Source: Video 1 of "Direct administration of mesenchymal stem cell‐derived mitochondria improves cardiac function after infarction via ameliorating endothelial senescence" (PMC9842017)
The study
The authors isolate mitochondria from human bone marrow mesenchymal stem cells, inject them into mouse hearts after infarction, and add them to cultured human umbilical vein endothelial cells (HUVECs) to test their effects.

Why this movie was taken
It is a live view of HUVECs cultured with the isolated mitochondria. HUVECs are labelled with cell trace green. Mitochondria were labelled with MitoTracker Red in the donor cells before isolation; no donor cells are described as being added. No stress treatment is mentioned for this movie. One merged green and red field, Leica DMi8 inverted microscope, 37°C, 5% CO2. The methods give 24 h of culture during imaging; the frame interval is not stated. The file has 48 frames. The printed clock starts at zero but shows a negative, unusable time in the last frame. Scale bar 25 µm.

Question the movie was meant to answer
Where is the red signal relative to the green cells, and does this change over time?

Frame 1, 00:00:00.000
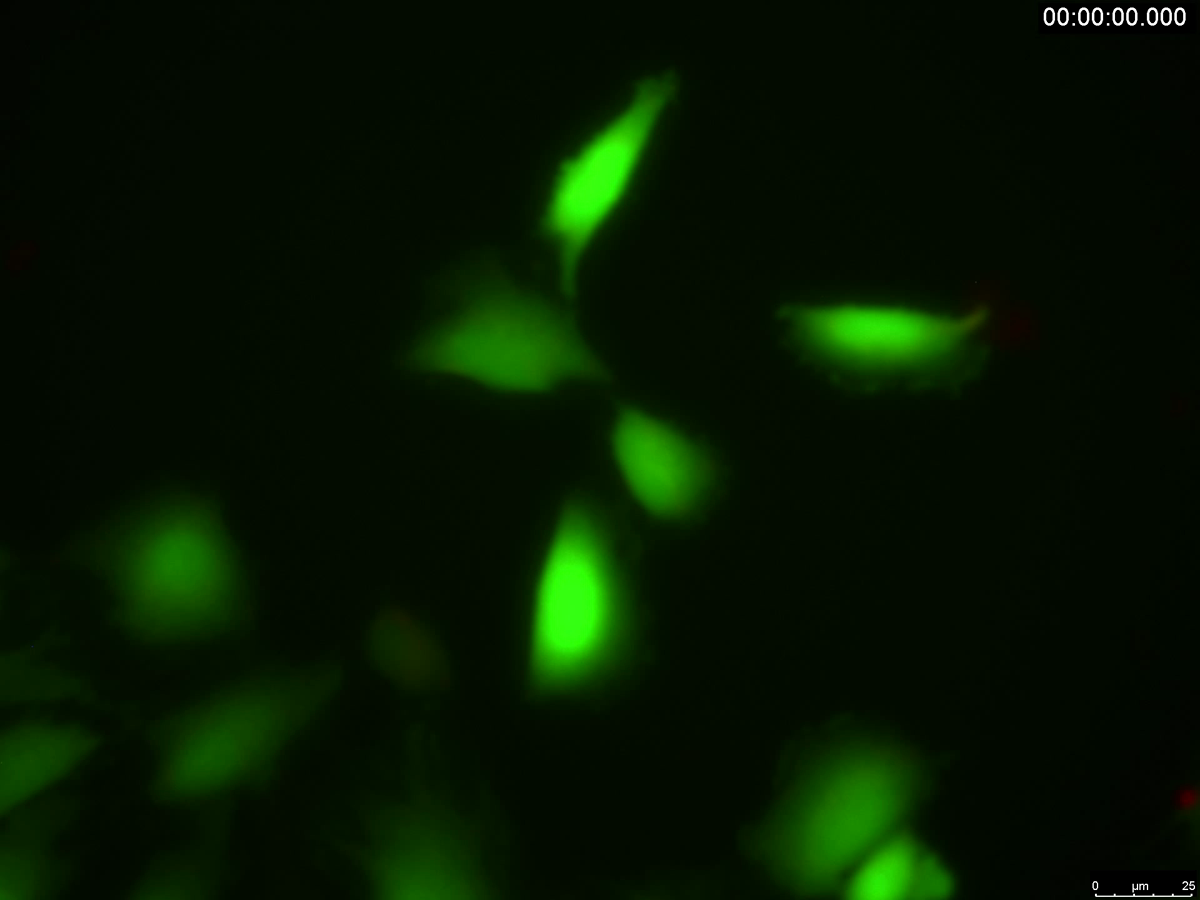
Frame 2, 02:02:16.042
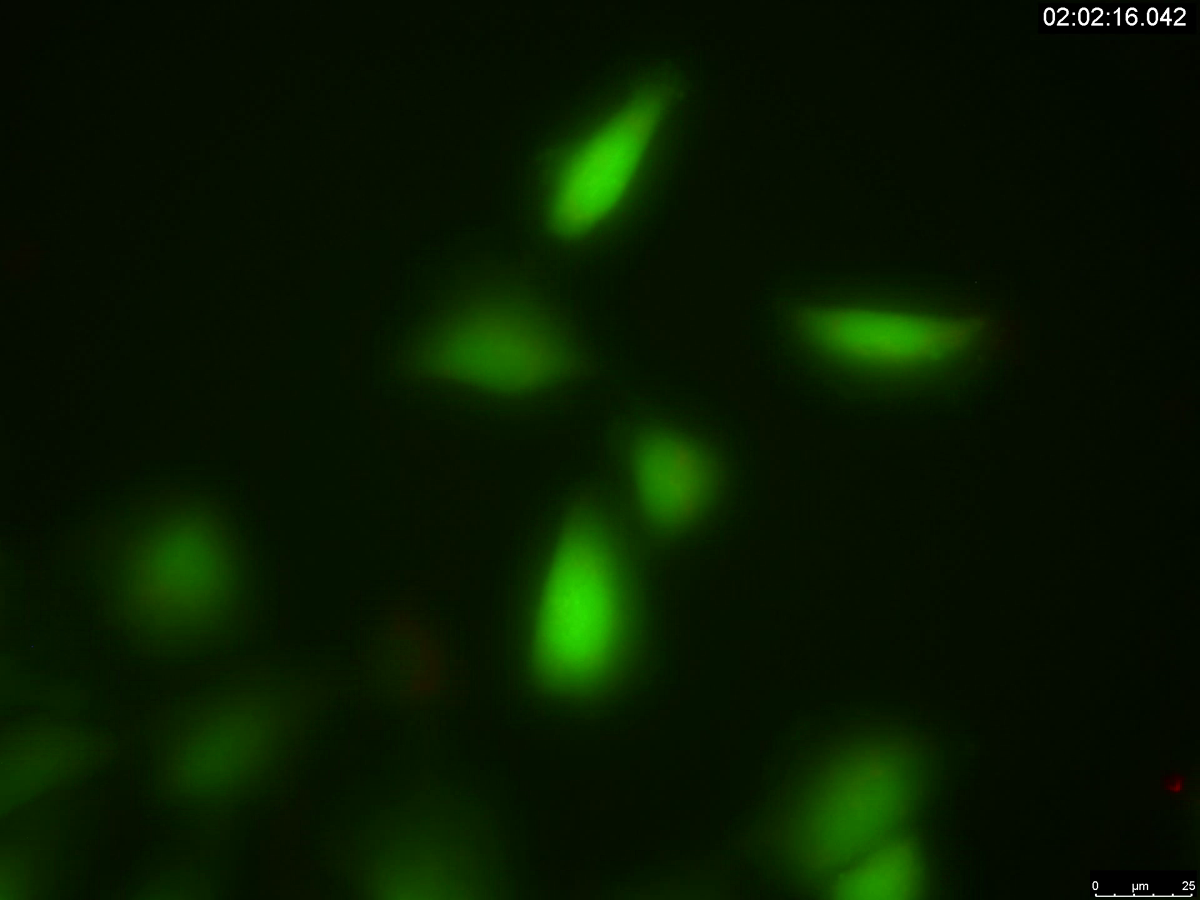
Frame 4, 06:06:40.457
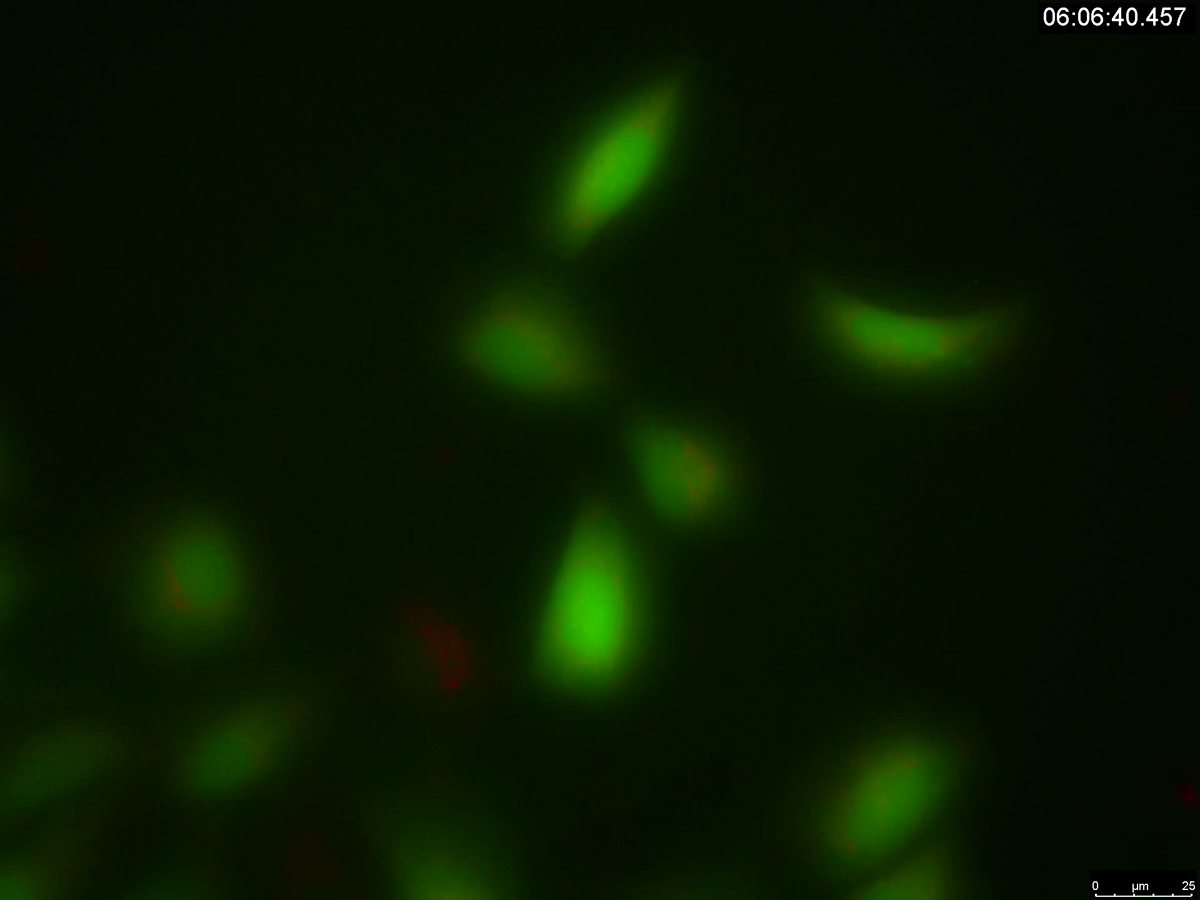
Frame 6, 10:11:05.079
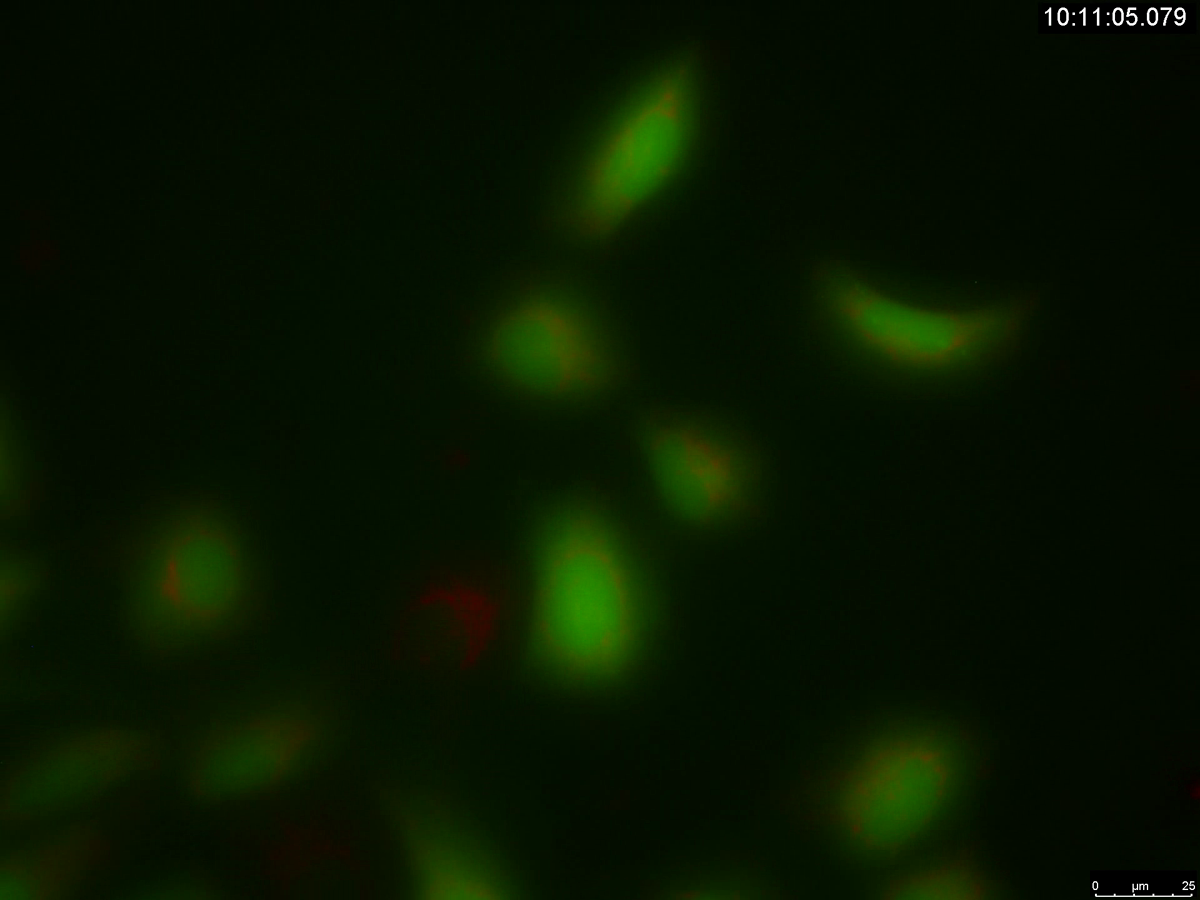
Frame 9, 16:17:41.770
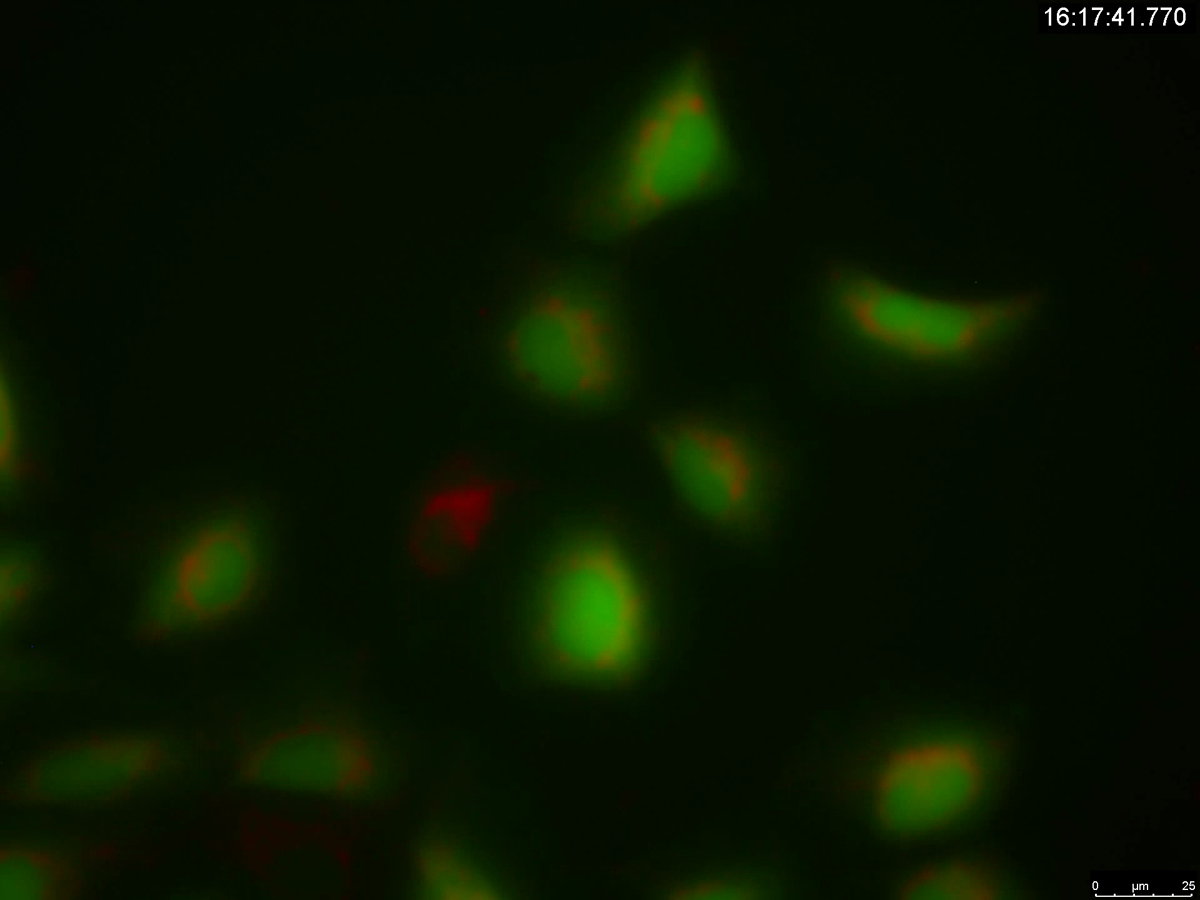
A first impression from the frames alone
Recipient cells fill with MitoTracker almost in step, then slow together. Seen: signal appears over every measured cell by the second frame, at least doubles in all eight by the fourth, and then slows in all of them; the earlier measurements put the spread between cells at a little over a tenth. The cells differ in shape, CellTrace load and distance from visible MitoTracker bodies. Inference: capture of sparse particles should give uneven, stepwise gains, whereas a shared soluble pool of dye loading resident mitochondria should give even, saturating ones. Very numerous particles too small to see could also give an even rise, and shared focus changes contribute. If leakage is right, the red signal reports dye equilibration more than mitochondrial transfer.

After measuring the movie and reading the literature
All recipient cells redden together, like dye loading
Blood-vessel cells given red-stained mitochondria turned red on nearly the same timetable in 12 of 12 tracked cells in one movie and 29 of 31 in another, which fits leaked dye staining the cells' own mitochondria, although the control that would prove it is not in the movies.

The tests that would settle the cause, a 37 C mitochondria-free supernatant and genetically tagged donors, are not in these movies. What follows separates what is seen from what is inferred.

Seen. Frame-1 red is mostly green bleed. With it removed, red rises in 12 of 12 tracked cells by frame 2, at least doubles again by frame 4 in 12 of 12, and slows in 12 of 12. One shared curve carries 99.5% of the variance. Levels are even (CV 0.05-0.09) only in six interior green cells; the CellTrace-poor cell is about twice as bright. Shared focus and exposure contribute to the step-by-step agreement.

Video 2 repeats the shared shape in 29 of 31 cells, but less tidily: doubling by frame 4 in 18 of 31, slowing against the first interval in 20 of 31, uneven levels, and two cells nearly red-free to frame 9.

Fine red structure is not present from the outset. It exceeds frame 1 by half in 1 of 12 cells at frame 2, 9 at frame 4 and 12 at frame 7 (Video 2: 5, 27 and 28 of 31). By eye it becomes filaments round the nucleus. A diffuse rise then a network fits dye loading, but texture cannot tell donor from resident mitochondria.

Inferred. Smooth curves alone do not exclude capture. Simulating equal independent particles, 20 or fewer per cell is rejected in Video 1 and about 50 fits; Video 2 tolerates about 20. The paper's stated dose amounts to 6.7 counted particles per cell, which neither movie's curve shapes allow. But that count implies an implausible 75 pg protein per particle, so uncounted particles are likely, and at 0.4 um they could arrive unseen. I put dye loading as the main source at about 70%, many-particle capture at about 20%; a mixture is possible.

The paper reads the signal as transfer and reports more at 24 than 6 h. Its Methods describe a supernatant leakage control, with no result found in text searched, Figs 1-5 or the supplement. Its fixed cells (Fig. 3b) look granular and uneven, which favours real particles in that assay.

MitoTracker moving without mitochondria is already published; the nearest opened paper is PMC13030966, with the same dye in PMC10917768. MitoCeption reports a negative medium control. This is a new case of a known caveat for two videos. It does not challenge the paper's mtDNA or functional data.

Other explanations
1. Capture of many small donor mitochondria or fragments as the main source: about 20%. For: particles peak near 0.4 um (Fig. 1c), under 2 pixels here, so arrivals could be invisible; Fig. 3b is granular; tagged isolated mitochondria enter cells in 1-2 h. Against: needs at least about 50 equal captures per cell in Video 1, and filaments would need fusion with the resident network. Mixed capture and leakage is possible and its ratio unmeasured.
2. Bleed, display scaling, focus or exposure as the whole effect: about 3%. Bleed explains frame 1 only; two of 31 green cells stay red-poor while 29 fill. Shared focus changes do affect single steps.
3. Growing red autofluorescence or phototoxic change: about 5%. Not excluded without an unlabelled well.
4. Whole contaminating donor cells as main source: about 2%. One red body in Video 2 and one CellTrace-poor cell in Video 1 could be donor-derived; origin unknown, and the latter also gains red.

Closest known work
Nearest: PMC13030966 (opened). Astrocytes with GFP-tagged mitochondria plus MitoTracker, including CMXRos; dye but not GFP enters neuronal mitochondria within minutes, also from conditioned medium, with mean somatic dye intensity plotted over 60 min. Same: dye loading of resident mitochondria followed live without contact. Differs: not isolated stored MSC mitochondria, not HUVECs, minutes rather than hours.
PMC10917768 (opened): the same dye (M7512) passes from MSCs, mitochondria-depleted cells and red blood cells far more than tagged proteins do; there it needed contact, and their wash test argued against simple leakage.
PMC4358056, MitoCeption (opened by passages): isolated MSC mitochondria; conditioned medium from labelled MSCs reported negative (data not shown). Counts against assuming leakage.
PMC4190914 (opened by passages): tagged isolated mitochondria engulfed in 1-2 h, then perinuclear. Supports real uptake.
PMC10426050 (not opened; abstract): whole-cell contaminants in isolates.
Left as new: only the per-cell curves and the capture bound in this HUVEC system.

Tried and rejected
Raw red means: frame 1 is bleed. Counting incoming particles: noise floor unstable and compression blocks interfere; no valid count, so absence of particles is not claimed. Distance from the Video 2 red body: no relation to gain (p = 0.23, 0.91), weak to half-time (rho 0.38, p = 0.04, one of three tests). Body after frame 3: tracking ambiguous. Main red spot: leaves the field edge. Exponential fit: Video 2 tau runs to its bound, so no saturating exponential claimed. Nucleolus-like spots in one cell: could be out-of-focus mitochondria. CellTrace load against plateau: no correlation (rho 0.17, -0.05). Earlier wordings dropped after a check: 'network in all cells by frames 2-4', 'network-first', and a '20-fold' rise from a near-zero baseline.

